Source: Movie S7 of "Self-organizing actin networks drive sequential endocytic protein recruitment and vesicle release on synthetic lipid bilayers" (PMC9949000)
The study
The authors coat microbeads with a synthetic lipid bilayer, attach purified budding yeast WASP (Las17, an activator of actin assembly), add cytoplasmic yeast extract, and test what endocytic proteins and actin do on the membrane. No living cells are filmed.

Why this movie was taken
It is an example with a 5 µm bead, for comparison with 2 µm beads. Cyan is lipid (2% Atto647-DOPE), green is Bzz1-GFP (a WASP-binding protein), magenta is Sac6-RFP (fimbrin, marking actin filaments). Single panel: 3D rendering of part of a spinning-disk confocal stack. The white circle marks the region the authors tracked; a white line traces its path. Time points are 79 s apart. The clock gives time since extract was added, from 95:0 to 147:7; it is labelled min:sec, but the digits after the colon may be tenths of a minute. Scale bars 5 µm. Many file frames are repeats.

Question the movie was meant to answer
Do the lipid, Bzz1 and Sac6 signals in the circled region change in shape, brightness or position over time, and how do they relate to each other?

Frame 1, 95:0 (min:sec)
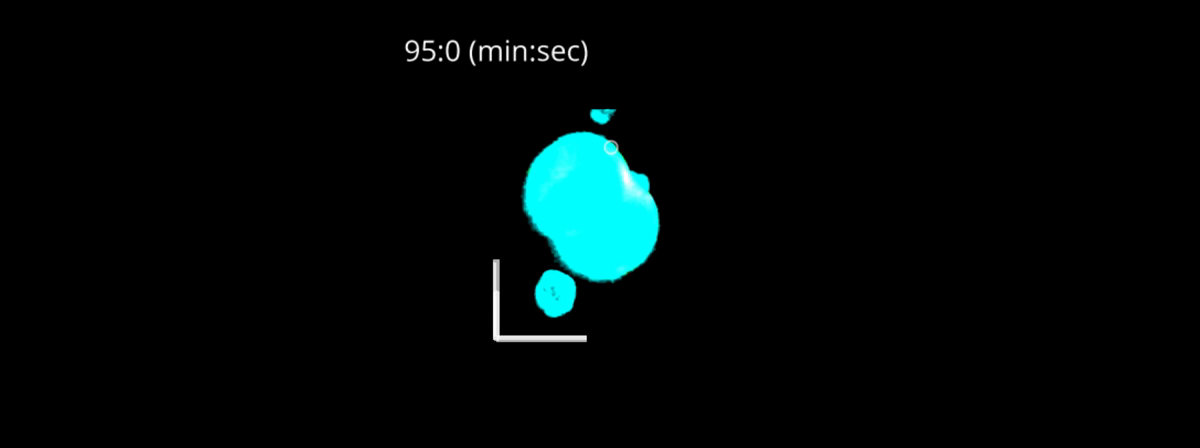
This is a cell-free reconstruction of the actin machinery of yeast endocytosis. A fluid lipid bilayer on a microbead stands in for the plasma membrane, bound Las17 supplies the nucleation signal, and extract supplies actin and its partners. In yeast, Las17 activates Arp2/3 to build branched filaments, Sac6 crosslinks them into a stiff network, and this network drives the membrane inward. Bzz1 has SH3 domains, thought to bind Las17, and a membrane-binding F-BAR domain (PMC10011730). The experiment asks whether these proteins, without a cell, organise or reshape membrane, here on a larger, flatter surface than a 2 µm bead.

At 95 min, actin has already assembled, but unevenly. The two-lobed lipid body is probably two touching 5 µm beads. Sac6 overlaps lipid most strongly at the cleft between the lobes, beside a small lipid bulge, with fainter patches on the upper lobe's outer shoulder and at the far end of the lower lobe. Bzz1 shows only where the rim is not saturated by lipid, but those traces are patchy: they line the flank from the circle to the cleft and also mark the far end and the outer shoulder. Bzz1 and Sac6 therefore seem to favour the same membrane regions, as expected if both follow active Las17. The circled membrane, on the upper lobe's shoulder, shows no distinct Sac6 patch or protrusion yet. Whether the bulge was made by actin or is simply attached lipid cannot be told from one frame.

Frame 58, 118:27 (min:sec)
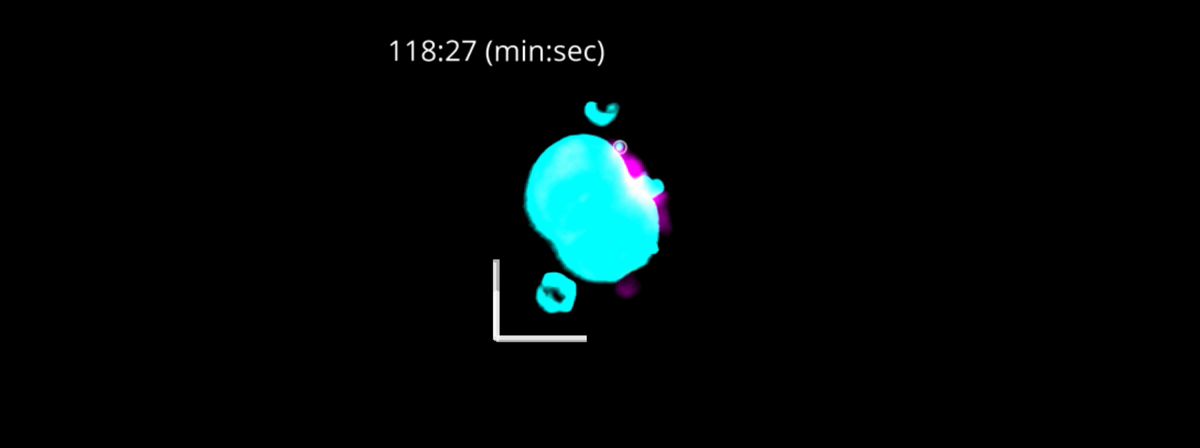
The actin network is now growing out from the membrane, and the circled membrane buds outward with it. Sac6 first spreads beyond the lipid edge at about 99 min, then thickens steadily into uneven caps flanking the cleft and a fainter patch at the far end of the lower lobe. Probably Las17 and Arp2/3 keep adding filaments at the membrane, so new network pushes older, Sac6-crosslinked network outward.

In the circle, smooth membrane first domes outward at about 103 min, while Sac6 strengthens in the membrane beneath it. The dome gains shoulders by 104 to 107 min, its base narrows by about 110 min, and Sac6 then surrounds it. By 118 min it is a round lipid spot just off the bead, with the circle displaced about 0.5 µm. This sequence fits lipid drawn out of the bilayer rather than a vesicle arriving from outside, although the circle's outline overlies the contact and a thin neck could be hidden. The cleft bulge also shifts outward by about 0.8 µm, starting as Sac6 spreads, so the same network probably moves it. A small lipid bump on the lower lobe has no obvious Sac6.

The Bzz1 traces on the flank are lost from view by about 105 min as Sac6 covers that rim, so their loss cannot be separated from masking. General lipid dimming may be bleaching, but cannot explain Sac6 spreading outward.

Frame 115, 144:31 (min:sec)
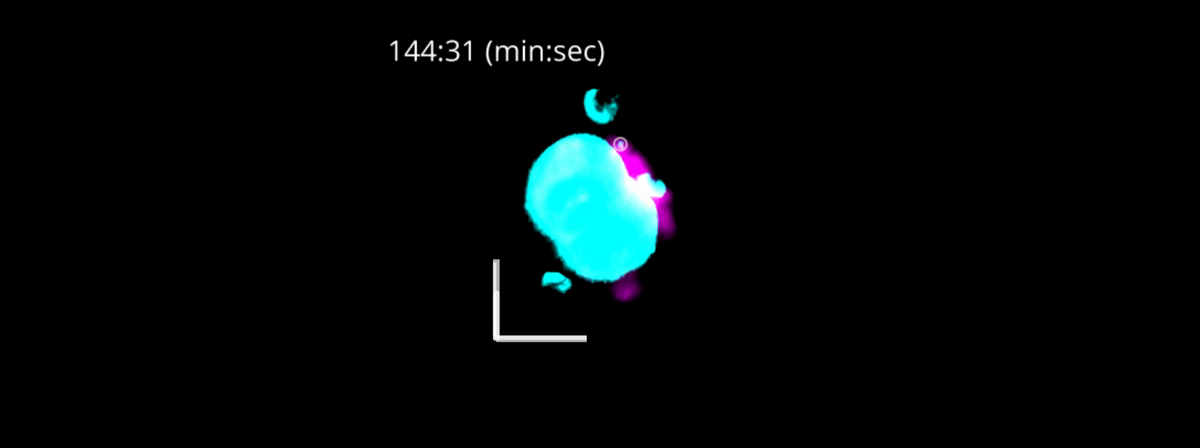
The actin network keeps growing, but slowly, and the circled lipid becomes an isolated spot inside it rather than moving on. Sac6 broadens in both caps beside the cleft, whose outer edges advance roughly 0.2 to 0.3 µm in 26 min, while the signal outside the bead about doubles in the lower cap and the far-end patch. Las17-driven assembly therefore probably continues, perhaps limited by resistance from the crosslinked network.

The lipid spot stays compact and shifts only about 0.1 µm, close to the bead's own jitter. By about 137 min the lipid signal between spot and bead has dropped, leaving a Sac6-filled gap with no visible neck. This fits a vesicle separated from the bilayer, but lipid dims everywhere, so a thin tether could have faded below view. By 144 min the spot is smaller and dimmer, with Sac6 around it, so the network is probably enclosing it. The cleft bulge overlaps Sac6 more yet barely moves, so actin does not keep dragging lipid outward at its earlier pace.

The detached lipid body below shrinks abruptly between about 127 and 131 min without visible Sac6, probably by moving or collapsing independently of actin. Bzz1 remains unresolved.

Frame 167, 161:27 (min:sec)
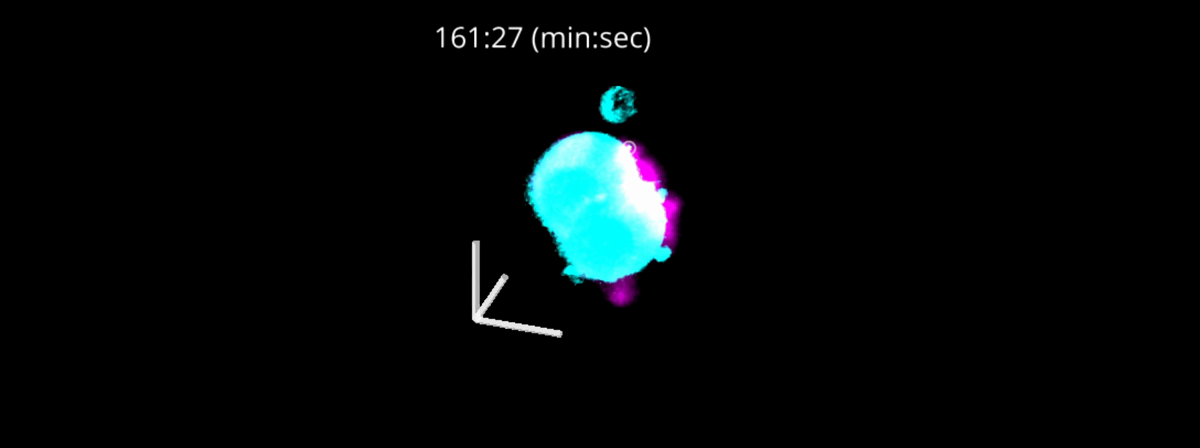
The actin network has nearly stopped expanding, but it keeps gaining crosslinked material. From 144 to about 159 min the outer edges of the Sac6 caps move less than 0.1 µm, while the Sac6 signal outside the bead rises by about 30% in the lower cap and 60% in the far-end patch, at least as fast as before. Filaments or crosslinker may therefore be accumulating inside a network that no longer advances, perhaps because it resists expansion, or because turnover balances outward growth. A simple shortage of actin monomer fits less well.

The circled lipid spot stays put inside the Sac6 cap and fades further, so the network holds it without visibly pulling it on. The cleft bulge is also stationary.

At 161 min the view rotates, so the broader Sac6-lipid overlap and the apparent joining of the lower lipid body to the bead are not new events. The turn shows Sac6 concentrated on one side of both lobes, across the cleft, with a dimmer but broad patch over the upper lobe's opposite shoulder. The authors' bright track now appears inside the circle and hides the lipid there. The lower-lobe bump projects clearly, still without obvious Sac6, so not every lipid protrusion here need be actin-driven. Bzz1 remains unresolved.

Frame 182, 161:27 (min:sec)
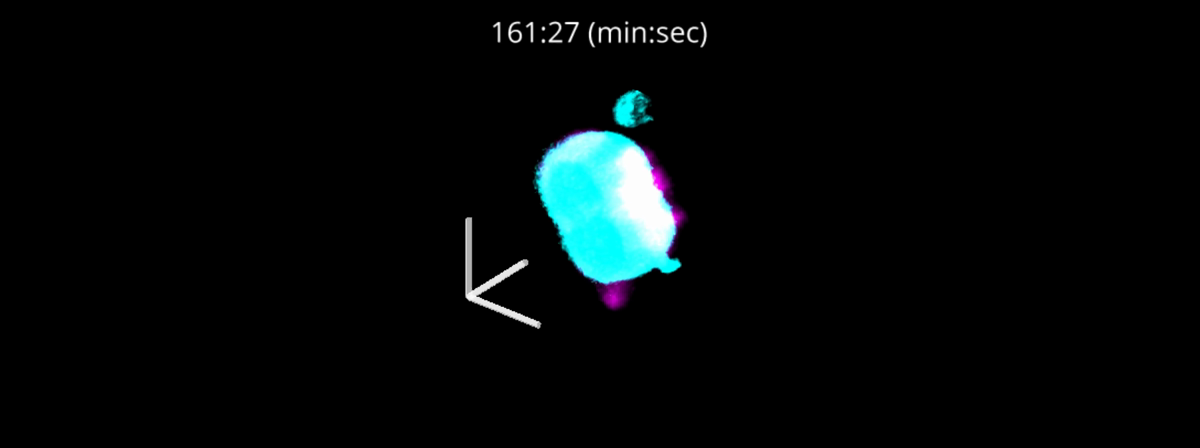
The clock stays at 161:27 while the view turns, so no biological time passes. The wider Sac6-lipid overlap, the narrower caps beyond the lipid edge and the loss of the circled spot come from perspective.

The new angle supports an uneven actin shell. Sac6 forms a dense, broad band along one flank of both lobes and across the cleft, a separate patch at the far end, and a dimmer patch that spreads across the opposite upper shoulder and shows only a thin rim beyond the lipid. Between these patches Sac6 is weak. Las17 activity or network retention was therefore probably uneven, or the shell broke symmetry as it grew, as actin shells on other beads can do. The rendering cannot separate these possibilities.

The far-end patch extends past the membrane with no visible lipid inside it, so network can grow outward without carrying a resolvable protrusion. Conversely, the lower-lobe bump now looks like a necked lipid bud without obvious Sac6, perhaps an attached vesicle. Bzz1 cannot be resolved, leaving its relation to either structure unanswered.

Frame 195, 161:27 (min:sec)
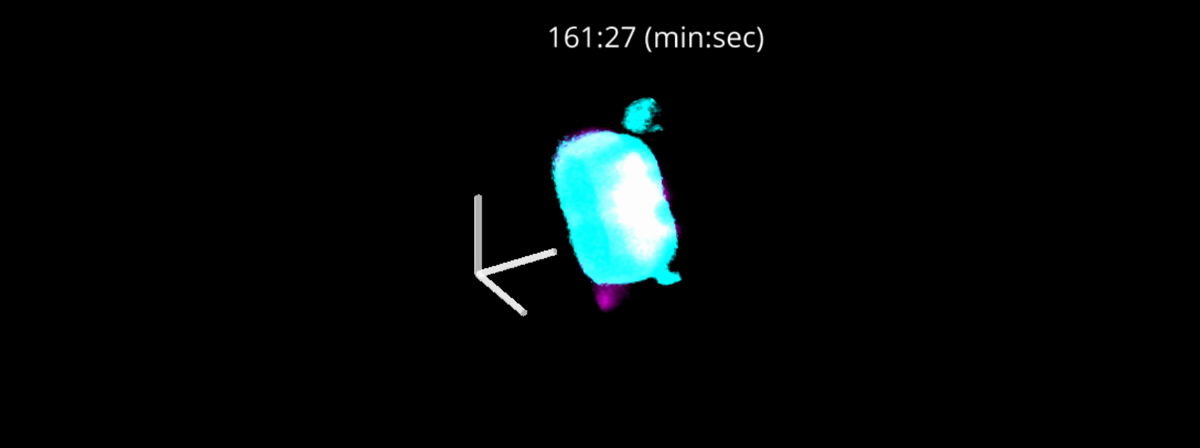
The assembly is still held at 161:27, so neither actin nor membrane changes here, and the shrinking Sac6 fringe along the flank is only perspective.

The turn shows that the dense Sac6 network is a bounded, irregular patch spanning both lobes and the cleft, with mostly lipid signal on either side. This strengthens the case for uneven actin assembly or retention, although the partial stack and axial blur could exaggerate it. At the patch's edge near the cleft, a small lipid-rich area with little Sac6 overlap comes into view. It is probably the cleft bulge, lying beside or outside the network rather than buried in it, which would weaken the idea that actin encloses and pulls it.

The far-end network still projects beyond the lipid, and the necked bud still lacks obvious Sac6. Saturated lipid and Sac6 overlap alone can produce the brightest region, so it is not evidence of Bzz1 recruitment.

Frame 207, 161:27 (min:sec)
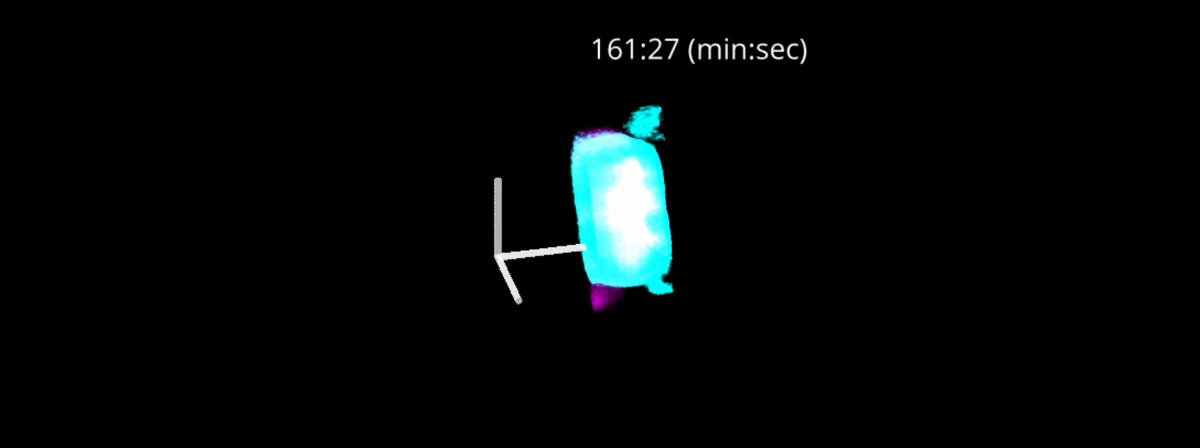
The assembly is still frozen at 161:27, so neither actin nor membrane changes. The last of the Sac6 fringe along the flank disappears only because that network has turned to face us.

The dense Sac6 patch moves with the body from off-centre to the middle, with lipid-dominated strips on both sides. It is therefore a real regional accumulation on this flank, not just the thickest part of the projection. However, its width now lies largely along what is probably the optical axis, and the far-end Sac6 ends in a straight edge, suggesting the partial stack cuts it off. My earlier case for a sharply bounded, asymmetric shell was therefore too strong: actin could continue beyond the rendered volume.

The lipid-rich area near the cleft still indents the patch's edge, consistent with membrane beside the network rather than buried in it. The necked bud and the separate lipid body still lack obvious Sac6, so neither shows evidence of actin-driven shaping. Bzz1 remains unresolved.

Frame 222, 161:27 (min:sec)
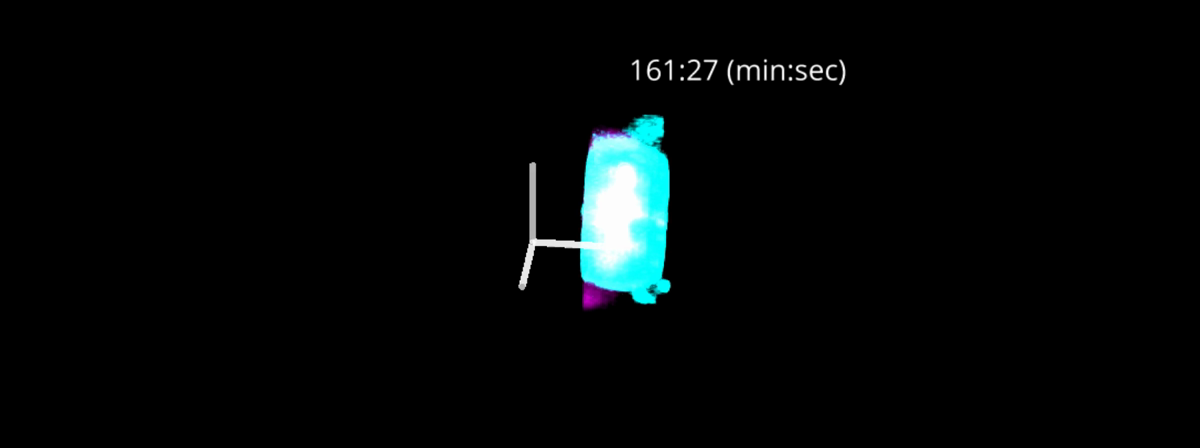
The assembly is still held at 161:27, so actin and membrane do not change. Turning through an edge-on view shows how they are arranged in depth.

The Sac6 network at the far end is strongest against a flat, straight face and fades inward, and the thin Sac6 fringe at the opposite end lies toward the same face. Actin therefore probably continues beyond the rendered stack, so the shell's true extent and asymmetry cannot be judged from this volume. The lipid bud and the separate lipid body lie toward the other face, away from that far-end network, which makes actin pushing or pulling them less likely.

The bud now resolves into two small lobes with a gap, so it may be a bent tubule or clustered vesicles rather than the single necked bud I described.

The lipid-rich notch near the cleft widens as it turns toward us, supporting membrane beside the dense network. A small bright spot beyond it may be Sac6 overlapping lipid, but signal saturation leaves Bzz1 unresolved.

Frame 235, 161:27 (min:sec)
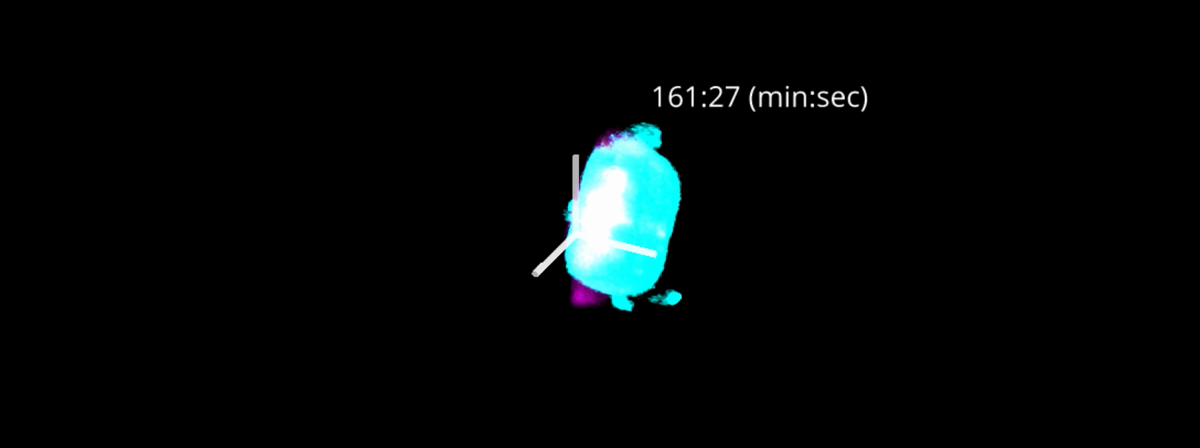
The assembly is still held at 161:27, so neither actin nor membrane changes. Turning past the edge-on view separates structures that had overlapped.

The supposed two-lobed bud opens into a short lipid bump attached to the bead and a free, elongated lipid body with a clear gap between them. My bent-tubule or vesicle-cluster reading was therefore probably wrong: these look like two objects that had lined up. Neither has obvious Sac6, although the far-end network lies close to the attached bump, so actin-driven shaping remains unsupported.

The dense Sac6 patch turns toward one edge, where a thin Sac6 fringe appears around a small lipid protrusion at mid-length. This is another candidate for the cleft bulge, making my identification of the lipid-rich notch less certain. Its contact with Sac6 would allow pulling or enclosure by actin, but a static view cannot show force.

Bzz1 remains unresolved, and the circled spot cannot be traced.

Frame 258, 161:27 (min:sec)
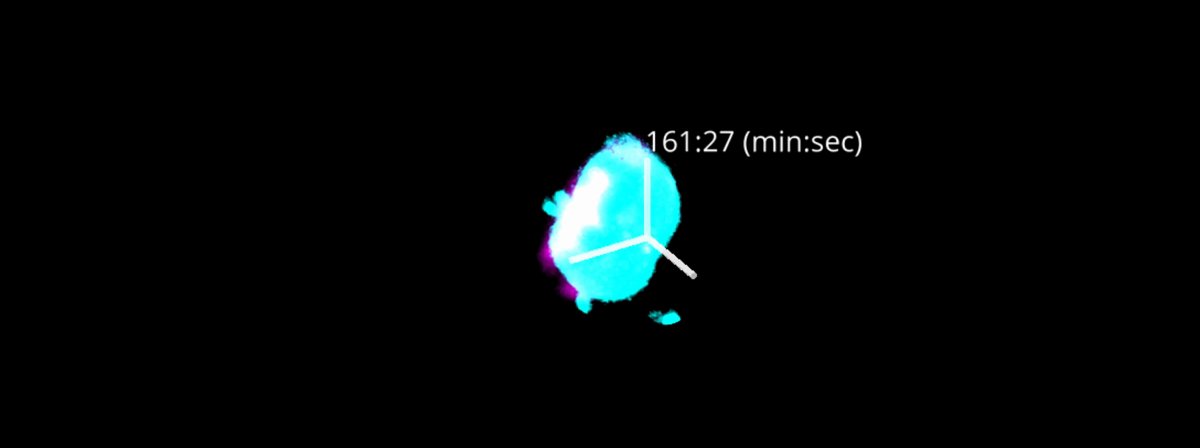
The assembly is still held at 161:27, so neither actin nor membrane changes, and this turn only adds spatial evidence.

The mid-length lipid protrusion now stands clear of the bead. Sac6 borders its base, but its tip reaches beyond the visible Sac6 fringe. If this is the cleft bulge, which seems likely but unproven, actin has not fully enclosed it. Network growing at its base could have carried the lipid outward, as the early shift of the bulge suggested, but lipid already attached there would look the same.

The dense Sac6 patch narrows as it turns toward the edge, exposing a broad surface with only faint, scattered Sac6 and a dimmer patch at the upper end. Sac6 remains detectable over saturated lipid, so this again supports regional actin accumulation. The far-end Sac6 now appears as patches along the lower flank, one beside the attached bump, so nearby actin could touch that bump. The separate lipid body has no obvious Sac6. Bzz1 remains unresolved.

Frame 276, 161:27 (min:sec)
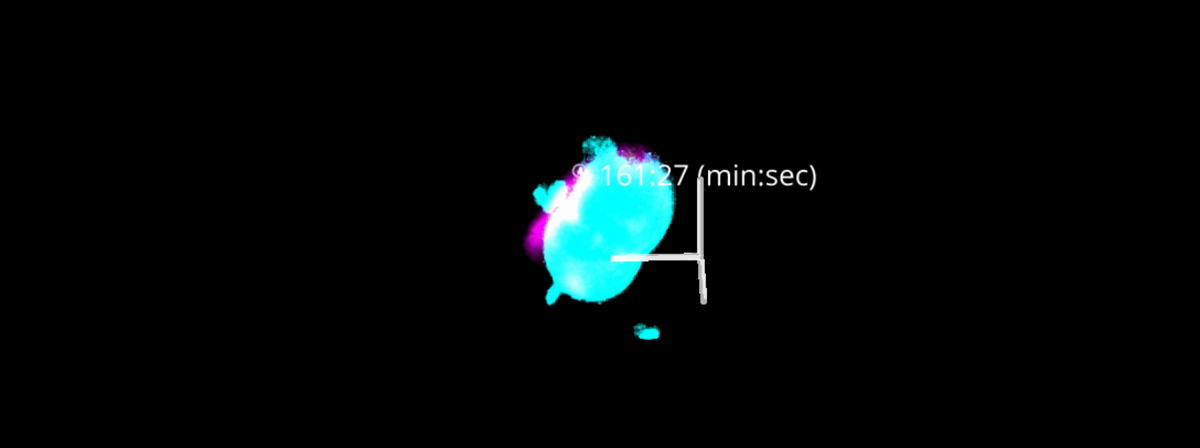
The assembly is still held at 161:27, so actin and membrane do not change; the turn only shows how they are arranged.

The forked mid-length lipid protrusion now sits between two Sac6 regions, a thick cap toward the lower lobe and a thinner fringe toward the upper one. This matches the early view of caps flanking the cleft, so it is very probably the cleft bulge. Sac6 and lipid overlap at its base while its tips stay largely free of Sac6. Actin could therefore push or hold the base, but it does not enclose the whole structure.

The circled region reappears on the same flank, at the upper end of the thin fringe. The bright mark inside it is mainly the authors' drawn track, which hides the faint lipid, so only its position is informative: the tracked lipid lies close to actin, though this cannot show whether actin moved it.

At the upper end, the Sac6 patch on the shoulder comes into profile beside a grainy lipid knob and extends beyond the membrane, so outgrowth is not confined to the dense flank. The lower attached bump loses its neighbouring Sac6 as that patch turns out of view, so their contact remains unproven. Bzz1 remains unresolved.

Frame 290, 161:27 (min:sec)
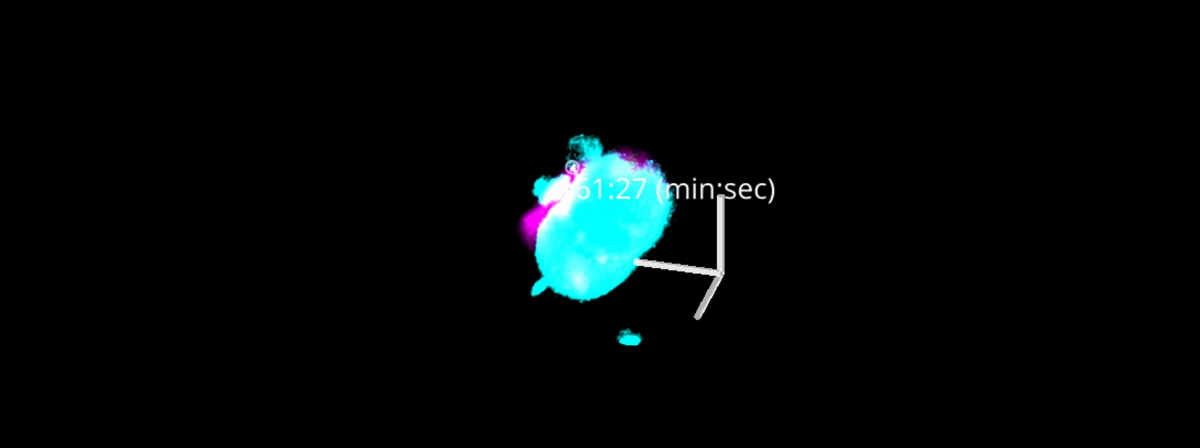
The assembly is still held at 161:27, so actin and membrane do not change, but this view clarifies how the network sits between the bead and its outlying lipid.

The circled region now stands slightly clear of the bead's bright surface, with Sac6 signal beside it and between it and the bead. The drawn track covers most of the lipid inside, so the circle gives the lipid's tracked position rather than its shape. That position fits lipid carried outward as Las17-driven network assembled beneath it, with its later stall reflecting the slowing of that network. Lipid trapped in the network or tethered to the bead would look similar.

A thin Sac6-rich, lipid-poor seam also opens between much of the cleft bulge and the bead. Actin growing in that gap could have pushed the bulge away, though any lipid neck may be hidden. More of the bulge now overlaps Sac6, leaving only its outer lobe clear, so my statement that its tips were largely actin-free depended partly on viewing angle.

The lower bump and separate lipid body still lack obvious Sac6. Bzz1 remains unresolved, and the bright mark in the circle says nothing about it.

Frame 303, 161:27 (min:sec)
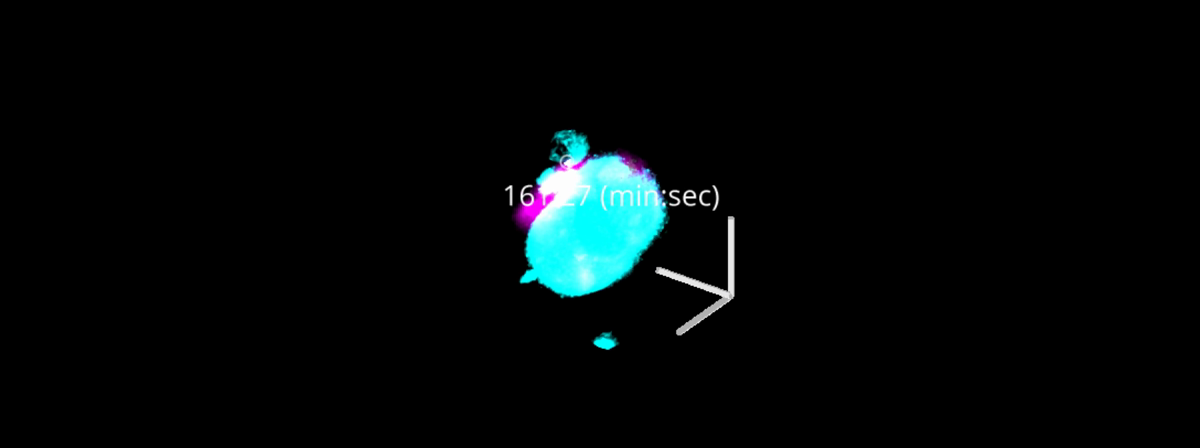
The assembly is still held at 161:27, so neither actin nor membrane changes, but this turn shows how the network meets the upper lipid knob.

A thin Sac6 strip now runs from the circled region along the gap between the knob and the bead, while the knob itself has no obvious Sac6. Actin growing in that gap could have lifted the knob or simply holds it there. The knob's patchy, dim-centred lipid suggests a loose vesicle cluster or collapsed membrane, though weak signal rendered near threshold could look the same. The circled region now overlaps the knob's edge, but the front view before the turn separated them by more than 1 µm, so they only line up in depth and the tracked lipid is not part of the knob.

The Sac6 seam beneath the cleft bulge closes into bright overlap, so my case that actin fills a gap there depends on viewing angle. The lower Sac6 cap still extends beyond the bead without visible lipid, confirming that network need not carry membrane with it. Bzz1 remains unresolved.

